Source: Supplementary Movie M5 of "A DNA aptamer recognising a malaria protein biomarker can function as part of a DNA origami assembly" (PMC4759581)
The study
The authors build flat rectangular DNA origami (about 90 × 60 nm) from M13 single-stranded DNA and short staple strands. Twelve staples, in a line near one edge, are extended with a 20-thymidine linker and a DNA aptamer selected against the malaria enzyme Plasmodium falciparum lactate dehydrogenase (PfLDH). They test how these aptamers behave once built into the origami.

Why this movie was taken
It is one of several high-speed atomic force microscopy (AFM) recordings made to follow individual origami over time instead of in static images. It shows aptamer-modified origami in the presence of PfLDH; no cells are present. There is no fluorescent label: AFM maps surface height, and brighter colour presumably means higher. The PfLDH tetramer is about 9 nm across. Single panel; both axes are in nm, with a field of about 250 nm. The printed clock runs from 0 to 79 s over 80 frames, about 1 s apart. The PfLDH concentration for this recording is not stated.

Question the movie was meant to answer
How do PfLDH and the aptamer-modified origami behave relative to each other over time, and where on the rectangle does any change occur?

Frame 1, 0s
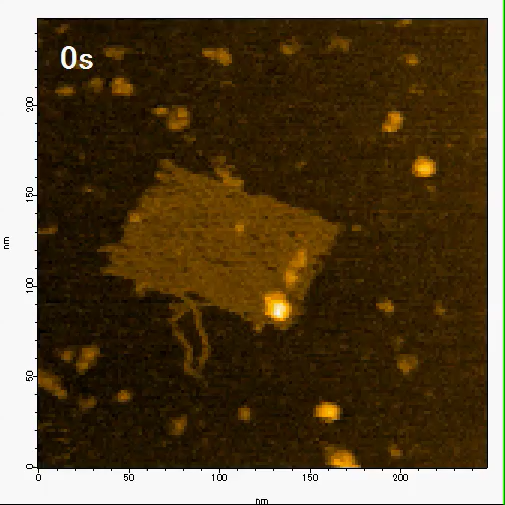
A sheet of folded M13 DNA lies flat on the surface, carrying twelve aptamers on flexible 20-thymidine tethers along a line near one edge. Each aptamer is a short DNA strand that folds into a shape recognising PfLDH, the parasite's tetrameric glycolytic enzyme. Binding of this kind is non-covalent, so an enzyme can arrive, stay and leave, and several closely spaced aptamers could hold or recapture it. The recording tests whether that happens, and whether it is confined to the aptamer line.

At the start, one site already appears occupied. A raised, broken ridge runs parallel to a short edge, just inside it, as expected for the aptamers. A much taller particle sits at one end of that line, near the corner. It is about 14 nm across, plausible for a 9 nm tetramer widened by the AFM tip, so it is probably bound PfLDH; one frame cannot exclude chance adsorption. The rest of the sheet is almost bare. Similar tall particles on the surrounding surface are probably adsorbed enzyme, while the lower ones could be protein subunits or excess staples. The thin loop leaving a long edge is probably unfolded scaffold DNA.

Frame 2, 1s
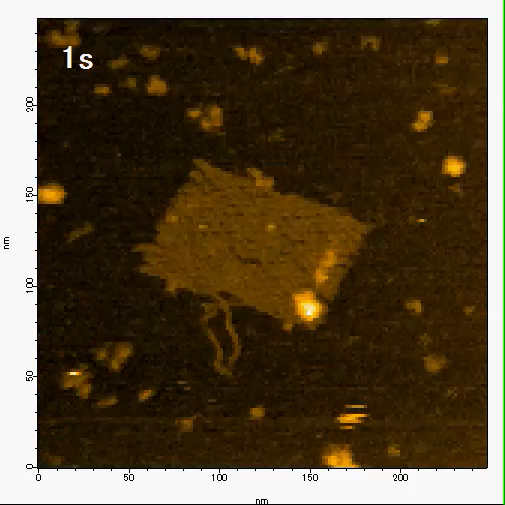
The presumed PfLDH stays on the aptamer line for this second. The particle near the corner keeps its height and its position relative to the ridge, while the origami and most surrounding particles shift together by about 17 nm. That shared shift is drift of the field during the scan, not diffusion of the origami, and it also explains the tall particle newly in view at the far side. The ridge is unchanged, so no further enzyme has visibly bound.

One of the tall particles on the bare surface behaves differently: it was compact and is now broken into separate scan lines, so it probably moved, or briefly detached and returned, while the tip crossed it. Weak adsorption would allow this, helped by pushing from the tip. The contrast fits firmer holding by an aptamer, perhaps by several, but another tall particle on bare surface also stayed intact, so one second of persistence does not prove specific binding.

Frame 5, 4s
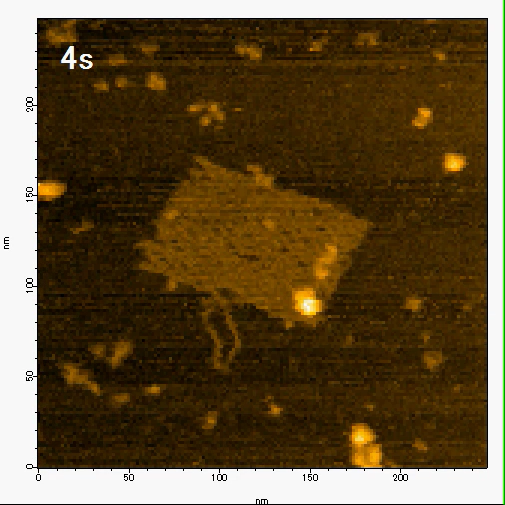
The presumed PfLDH remains held at the corner end of the aptamer line, now for four seconds. It keeps its height and its distance from the ridge as the whole field creeps about 2 nm. Any unbinding and rebinding must be faster than the one-second sampling or leave the enzyme at the same site. The ridge has not risen, so no second enzyme has visibly settled on the other aptamers, and the bare face of the sheet gains nothing.

On the open surface, the particle that was broken into scan lines has gone from its place. By 2s an intact particle of similar height lies about 15 nm away, against a tall neighbour, and it stays there. The same molecule probably slid or hopped there and lodged, perhaps pushed by the tip, though loss of one enzyme and arrival of another would look the same. Other tall particles off the origami have also stayed put, so surface adsorption alone can last this long, and persistence still does not establish aptamer binding.

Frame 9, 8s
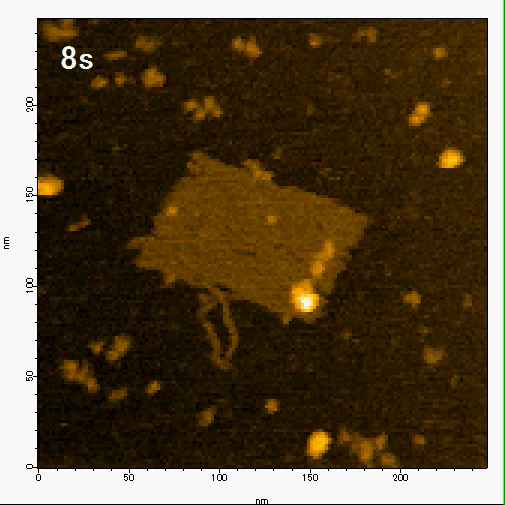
Enzyme-sized particles on the open surface are moving or collapsing, while the presumed PfLDH on the aptamer line stays put. Of the two tall neighbours near the origami, one leaves its place by 6s and a particle cut off mid-scan appears about 30 nm away, with a stray fragment beyond it. By 7s an intact particle sits nearby and remains. This is probably the same molecule hopping over a weakly binding surface, perhaps with help from the tip, so its earlier lodging was only temporary.

The second neighbour loses its height between 7s and 8s, from about 3.5 to 2 times the thickness of the DNA sheet. A patch of several low lobes, nearly 30 nm across, lies there instead, partly on surface that was bare a few seconds before. A protein falling apart or flattening into lower pieces fits this better than clean desorption from material beneath, though the frames do not identify the pieces.

At the corner the held particle keeps its height and its lower shoulder, and the ridge gains nothing. That strengthens the case for retention there, but other tall particles on bare surface also persisted, so eight seconds still cannot prove specificity.

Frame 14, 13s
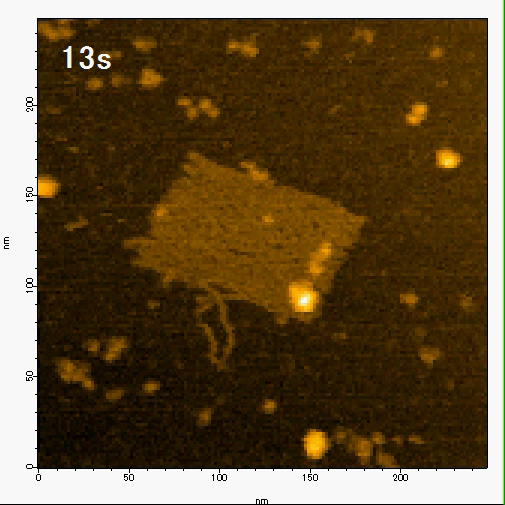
The presumed PfLDH is still held at the corner end of the aptamer line, now for 13 seconds, and no further enzyme has visibly joined it. Its tall peak and lower shoulder flicker slightly in outline but do not leave the site, and the rest of the ridge stays low. The unoccupied aptamers therefore gained nothing, perhaps because few free enzymes reach them or because binding is too brief to be caught at one scan per second.

The tall particles on the bare surface also stop moving: those still in view keep their places apart from about 2 nm of shared drift. The earlier hopping was thus probably limited to a loosely attached minority, and this quiet spell gives no new evidence for aptamer specificity.

Away from the aptamers, a low knob shifts about 5 nm toward the opposite short edge by 9s and stays there, probably a loose DNA end changing position. The sheet itself remains intact.

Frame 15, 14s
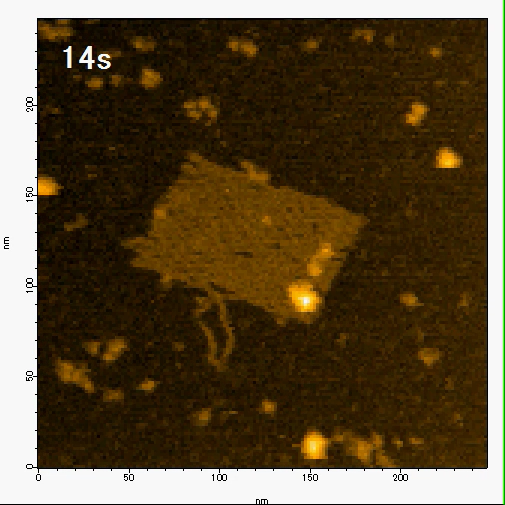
The system did not visibly change over this second. The presumed PfLDH stays at the corner end of the aptamer line with its peak and lower shoulder in place, and the other aptamers remain low, so there is no sign of release, exchange or a second capture. Release followed by recapture within the second would go unseen.

The tall particles on bare surface also keep their places to within a nanometre or two, so this interval does not separate aptamer binding from plain adsorption. A brief low streak on the open surface, only a scan line or so thick, may be a small molecule passing under the tip, but it could equally be noise.

The presumed scaffold loop holds nearly the same outline. A strand free in solution would probably writhe much faster than the scan and blur, so the loop is probably stuck to the surface along much of its length, which would also help to anchor the origami.

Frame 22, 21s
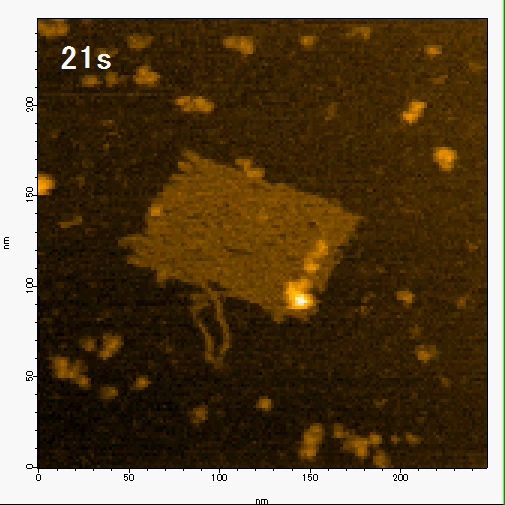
The presumed PfLDH on the aptamer line keeps its height while two enzyme-sized particles on bare surface collapse. One stays tall through 20s, then by 21s only a low, two-lobed patch, elongated to about 20 nm, remains in its place, at a little under half the height. The other, off the aptamer-bearing short edge, falls from about four times the sheet's thickness at 19s to a little over two at 21s without leaving its site. Both losses take only one or two scans.

Desorption that uncovers material beneath could explain one case, as could the similar loss at 8s, but repeated falls to about half height favour protein coming apart or flattening. PfLDH is a tetramer, and tip force or contact with the surface could split it into lower subunits lying side by side. Many low surface particles are also two-lobed, which fits but does not prove this.

At the corner, the held particle's peak and shoulder become more distinct from about 18s, with a notch between them. The protein may have tilted, but a sharper tip could look similar. Its peak is retained and no further enzyme visibly joins the ridge. One tall bare-surface particle, at the field's edge, also persists, so specificity remains unproven.

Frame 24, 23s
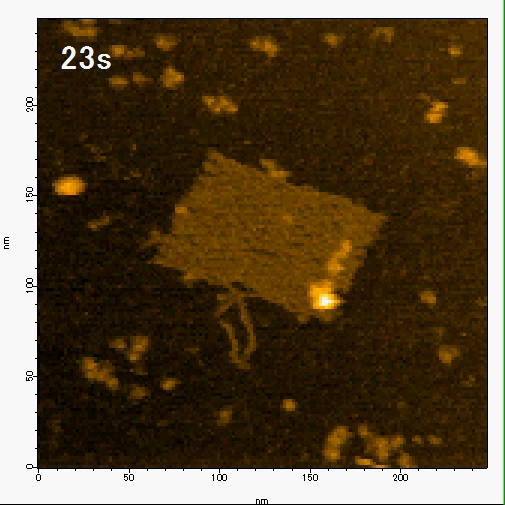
The presumed PfLDH stays on the aptamer line while a collapsed protein-sized particle on bare surface spreads further. This free particle, off the aptamer-bearing short edge, had already lost nearly half its height by 21s but was still compact, about 12 nm across. By 22s it is stretched to about 16 nm, and it keeps that low, elongated form at 23s. The shared drift, about 14 nm by 23s, does not explain a change in one particle that lasts two scans. Loss of height first and spreading second fits a protein flattening or coming apart into subunits on the surface, perhaps under the tip, better than a simple tilt or desorption, though the frames do not identify the pieces.

At the corner, peak and shoulder travel with the sheet and keep their spacing from the ridge, which gains no further enzyme. A tall particle brought back into view on the opposite side also remains, so surface adsorption alone can still match this persistence. A raised streak appears at the field's lower border, but it is too cut off to count as an arrival.

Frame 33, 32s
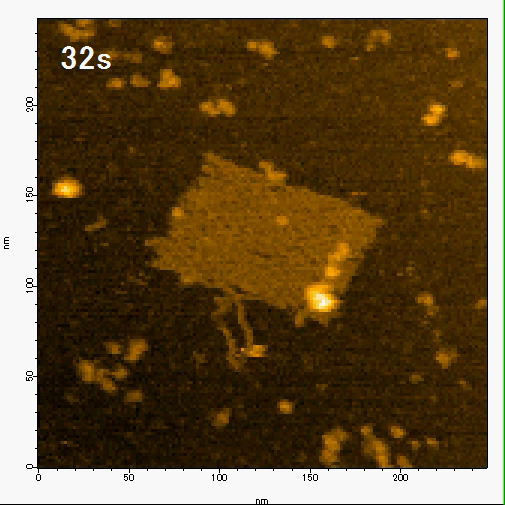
A mobile particle crosses the open surface and repeatedly contacts the scaffold loop, while the presumed PfLDH stays on the aptamer line. At 24s an extra raised patch lies within a surface cluster; by 26s it has gone, and broken scan lines appear from open surface up to the loop. One molecule hopping during the scan probably made all these traces, though several could. A particle then sits at the loop's outer tip at 28–29s, beside its upper part at 30s, about 16 nm away, and near the tip again at 32s. The border streak at 23s, which I discounted, may have been this visitor arriving.

The visitor could be PfLDH, a subunit or a DNA strand. The loop presumably carries no aptamers, so its contacts are probably weak and non-specific, perhaps aided by the tip. The loop keeps its outline, supporting surface anchoring. At the corner, the enzyme holds its place, and no new particle visibly settles on the remaining aptamers.

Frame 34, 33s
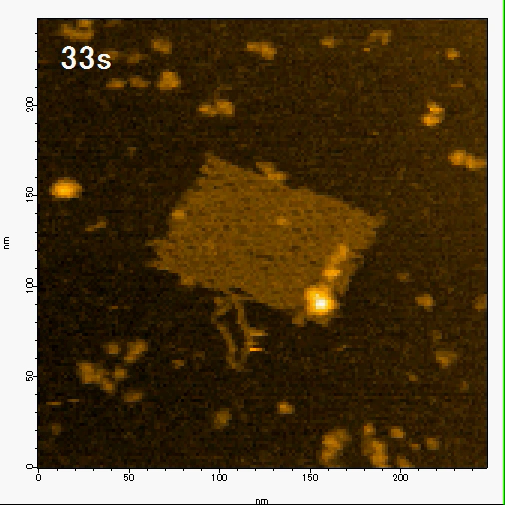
The visitor at the scaffold loop is loosening its contact, while the presumed PfLDH at the corner stays held. At 32s the visitor sat as a compact body beside the loop's outer tip. Now the same arm carries only separate scan-line fragments, spread over about 10 nm toward the sheet. The molecule probably slid or hopped along the strand, or detached and returned, as the tip passed line by line. This supports the earlier reading of weak, non-specific contact, and the nearly unchanged loop outline suggests that the particle moved and the DNA did not.

The enzyme at the corner keeps its peak under the same tip, so it is held more firmly than the visitor. Another tall particle on bare surface also stays, so firm holding still does not require an aptamer. That particle looks slightly lower, but the whole image has dimmed, so I would not read this as breakage. The remaining aptamers gain no visible enzyme.

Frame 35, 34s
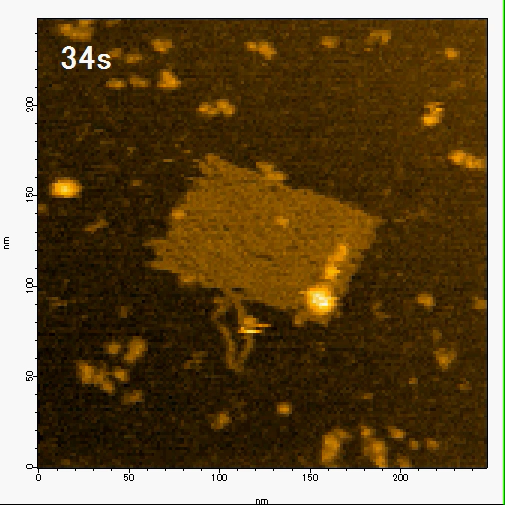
The visitor is still hopping along the same arm of the scaffold loop, and it has moved closer to the sheet. Its scan-line fragments now lie roughly 8–10 nm nearer the origami, as a low body that ends in two raised streaks across the DNA, the last of them abruptly cut off. The molecule was therefore probably displaced while the tip crossed it, staying within reach of the loop through brief re-contacts. One streak approaches the height of the tall particles, which slightly favours an enzyme-sized protein over a loose DNA strand, although the tip can overshoot on a single line. The loop itself keeps its course.

The presumed PfLDH at the corner remains on the aptamer line. Its top looks broader and more uneven, possibly a small wobble on the tethers, but ragged sheet edges in this scan make noise equally plausible. The tall bare-surface particle looks higher again, supporting my reading that it did not break at 33s. No enzyme visibly joins the remaining aptamers.

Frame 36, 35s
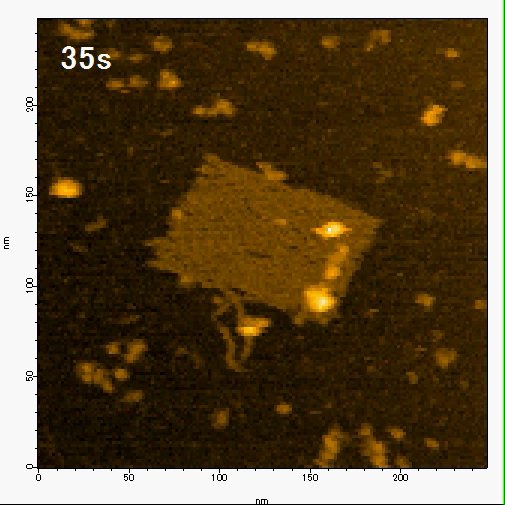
A second enzyme-sized particle has landed on the origami, the first new arrival seen on its face, and it is close to the aptamers. The sheet was bare there at 34s; at 35s a particle as tall as the presumed PfLDH stands about 12 nm beyond the far end of the visible ridge, slightly toward the sheet's interior. A 20-thymidine tether can stretch roughly that far, so an end aptamer has probably caught a PfLDH, though chance landing on DNA is possible. Its flattened outline, about 20 nm along the scan lines but only 8 nm across them, suggests that it moved, arrived or left while being scanned, so stable binding is not yet shown.

The loop visitor has settled into a fuller, two-lobed body on the same arm. The newcomer is therefore probably a separate molecule, unless one molecule jumped about 70 nm mid-scan. The corner enzyme stays held, so the new particle is not that one relocated.

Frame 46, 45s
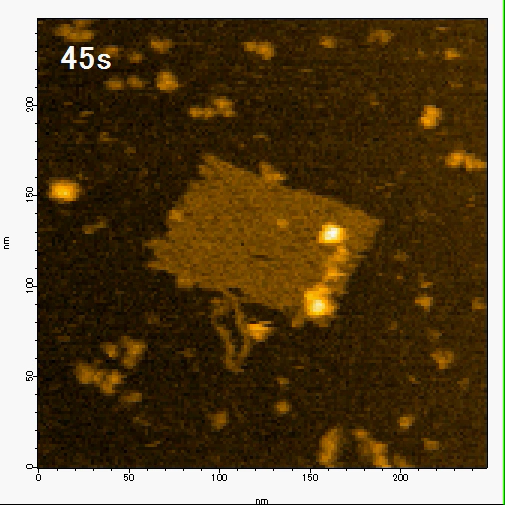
The newly landed enzyme-sized particle is now being retained at the far end of the aptamer line. Its flattened outline at 35s has become round by 37s, about 14 nm across, matching the corner particle in size and height, and it keeps this place through 45s. The squashed shape was therefore probably an arrival or early movement caught mid-scan, before one or more tethered aptamers secured a PfLDH. With two similar particles now at opposite ends of the line, and none on the much larger bare face of the sheet, aptamer capture becomes more likely than chance landing.

The loop visitor behaves differently. It appears as fragments across both arms at 37s, near the loop's base at 38s, as barely a scan line at 40s, and beside one arm again from 42s, still breaking up at 43s. Such repeated loosening fits weak DNA contact, although exchange between molecules is possible. The intervening aptamers gain no tall particle, and persistent adsorption elsewhere still prevents proof of specificity.

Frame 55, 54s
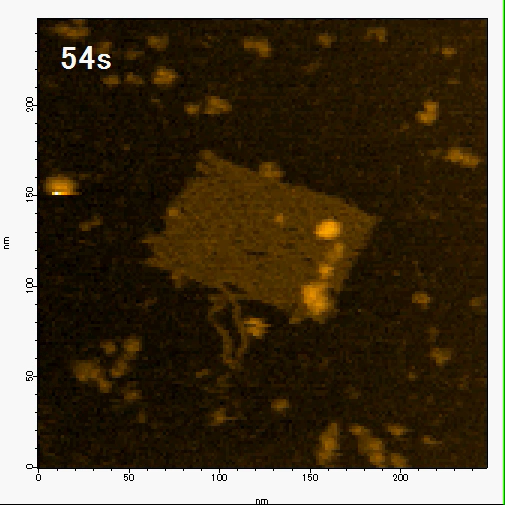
Two presumed PfLDH molecules remain at opposite ends of the aptamer line, but the corner one is losing its tall part. At 45s the pair were about equally tall. From 47s the corner particle is the lower of the two, and by 54s its corner-side peak has sunk from about four times the sheet's thickness to about 3.4. Its shoulder keeps its height, so the two now merge into a broad body elongated along the ridge. The protein may be tilting or being re-held by different tethers, but a loss confined to one side fits equally well with material leaving or breaking off under the tip. Both particles look dimmer at 54s because the whole image has dimmed, so only their relative heights are informative. The nearest ridge bump rises slightly, but the aptamers between the pair gain no tall particle.

The loop visitor frays at 51s but stays beside the same arm throughout, so its contact is more durable than my weak-binding reading implied. On bare surface, the tall particle at the field's edge is abruptly cut off at 54s with a bright line, so the tip probably displaced it mid-scan. That would favour firmer holding at the aptamers, if it does not return.

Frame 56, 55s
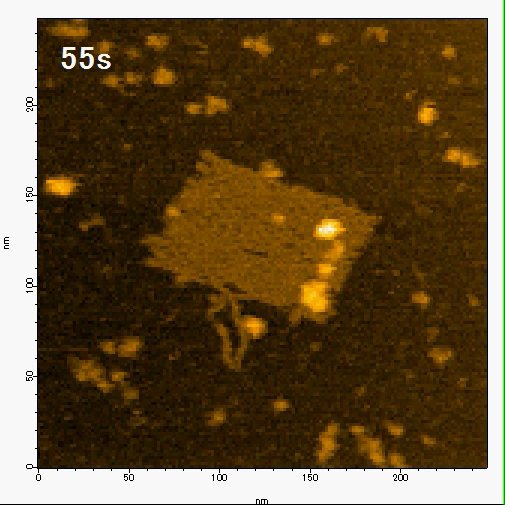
Both presumed PfLDH molecules stay at opposite ends of the aptamer line, and no tall particle joins the aptamers between them. The corner protein keeps its broad, merged outline and remains the lower of the two for another scan. It has therefore probably adopted a lasting new pose on its tethers, or lost material, instead of wobbling briefly. The far-end protein looks taller, but the whole image, sheet included, has brightened, so I would not read this as growth or a second enzyme stacking on it.

The tall particle on bare surface that was cut off at 54s is whole again in the same place, so it was at most nudged briefly, and my suggestion that its loss would favour the aptamers falls away: plain adsorption can still match their hold. The loop visitor is compact again beside the same arm, which supports durable contact there too.

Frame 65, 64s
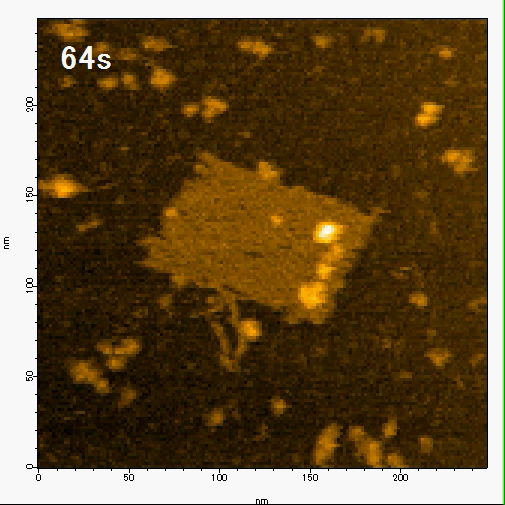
The corner of the aptamer line loses its enzyme-height particle, while the far-end PfLDH keeps its full height. Between 55s and 56s the corner-side peak drops from about 3.2 to 2.5 times the sheet's thickness, and it sinks to about 2.2 by 64s. The former shoulder survives as a low, rounded body, no taller than the nearest ridge bump, with its centre about 3 nm farther from the corner. My "lasting new pose" therefore no longer fits. Either PfLDH was released from beside a lower occupant, or the tetramer came apart and left a piece on the tethers. Free particles also collapsed to low remnants, so breakage under the tip is as likely as unbinding.

On bare surface, the last tall particle in view begins to fail in the same way, sinking from about 3.5 to 2.7 between 57s and 64s as it spreads sideways. Another, lower one flips between compact and two-lobed outlines, which suggests a reversible movement.

The loop visitor lets go and comes back. At 56s its usual spot is empty, and broken scan lines lie at the loop's outer tip, about 16 nm away. By 60s a compact particle is back on the arm and stays. One molecule probably shuttled between favoured contacts, although exchange would look similar.

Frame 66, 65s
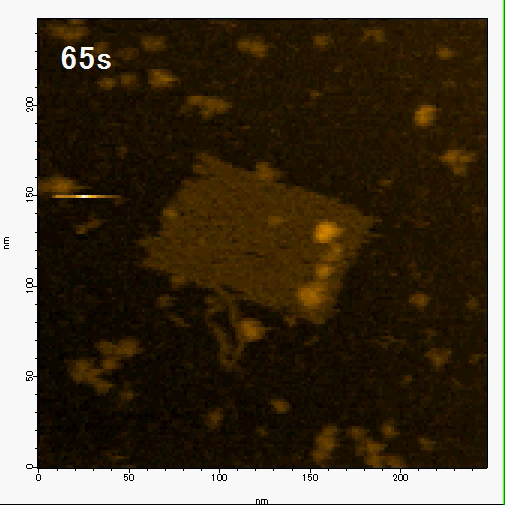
The far-end PfLDH is now the only enzyme-height particle on the aptamer line, while bare-surface particles are disturbed around it. The corner site keeps its low, rounded remnant with no sign of recapture, and the aptamers between gain nothing tall. Everything looks dimmer, probably because one extreme scan line has stretched the height scale, so only relative heights count.

That line cuts across the bare-surface particle that was interrupted at 54s and had been sinking and spreading by 64s. A second interruption suggests that the tip is dragging a loosely held part of it, which would fit a protein coming apart on the surface, though a tip-tracking error is possible.

On the opposite side, the particle that had been flipping between one and two lobes is compact again, as expected for a reversible tilt or for two parts shifting against each other. The loop visitor stays beside its arm.

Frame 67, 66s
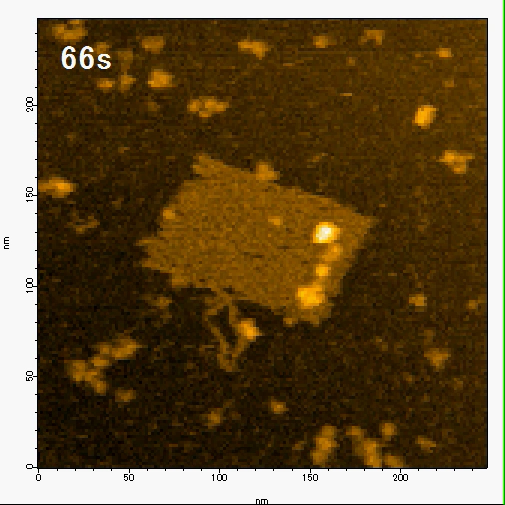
The far-end PfLDH remains held and clearly taller than everything else on the aptamer line, where the corner site still carries only its low remnant. Much of the apparent brightening comes from the height scale recovering after the extreme line at 65s, so I would not infer growth or stacking. The aptamers between still show only their low, separate bumps.

The bare-surface particle crossed by that line has not recovered its height. It is in the same place but lower and broader than at 64s, at a little over twice the sheet's thickness compared with about 3.5 before 58s. The tip therefore probably removed or flattened part of it, and no enzyme-height particle is now left on the bare surface in view. A particle can lose height without leaving, so persistence of a spot does not show that an intact enzyme is still there. The once two-lobed particle on the opposite side stays compact, and the loop visitor also holds its contact. Retention of height at the far end is now the clearest difference from the bare surface, but it rests on one molecule.

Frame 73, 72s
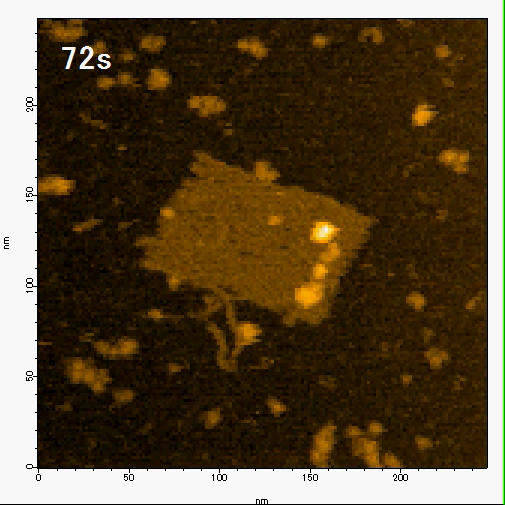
A small mobile molecule is visiting the open surface beside the aptamer edge without being captured, while the far-end PfLDH stays on the line. A compact particle appears on bare surface at 70s. At 71s that spot is empty and a similar one sits about 27 nm away, against a low resident particle; by 72s it has gone. One molecule probably hopped between weak contacts, though two brief visitors would look alike. It came no closer than roughly 50 nm to the corner site, well beyond a 20-thymidine tether's reach, so its escape is no evidence against the aptamers.

The loop visitor breaks into streaks about 6 nm nearer the sheet at 71s, then is compact near its old place at 72s: another brief loosening and re-contact, or a replacement. The far-end enzyme shows no such break-up over these scans, which modestly supports firmer holding. The corner keeps only its low remnant, so its aptamers have not visibly caught a new enzyme, and those between gain nothing tall. Before failing, one bare-surface particle had stayed tall longer than the far-end enzyme has so far, so specificity is still unproven.

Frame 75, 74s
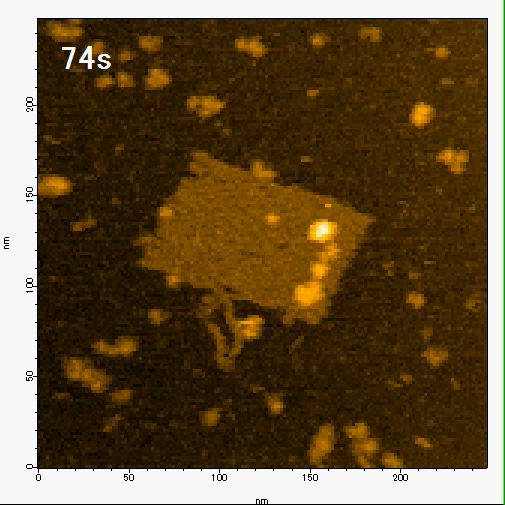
The far-end PfLDH keeps its full height and the corner site its low remnant, while weaker contacts around them keep rearranging. The loop visitor is cut to a thin, flattened body at 73s, and by 74s it is full-sized again, about 3 nm nearer the sheet. It probably slipped or briefly let go as the tip crossed it, then was re-held by the same arm. The arm barely moves, so the give is at the visitor–DNA contact and not in the strand.

In a surface cluster beyond the corner, one low lobe disappears by 74s as its neighbour about 12 nm away fills out. This probably reflects a small piece shifting across, though one could have left as another grew.

At 74s a speck one or two scan lines thick appears on the sheet about 14 nm from the far-end protein. It could be a molecule touching briefly near the aptamers, but noise is as likely, so I do not count it as a capture. The aptamers between the two ends gain nothing tall.

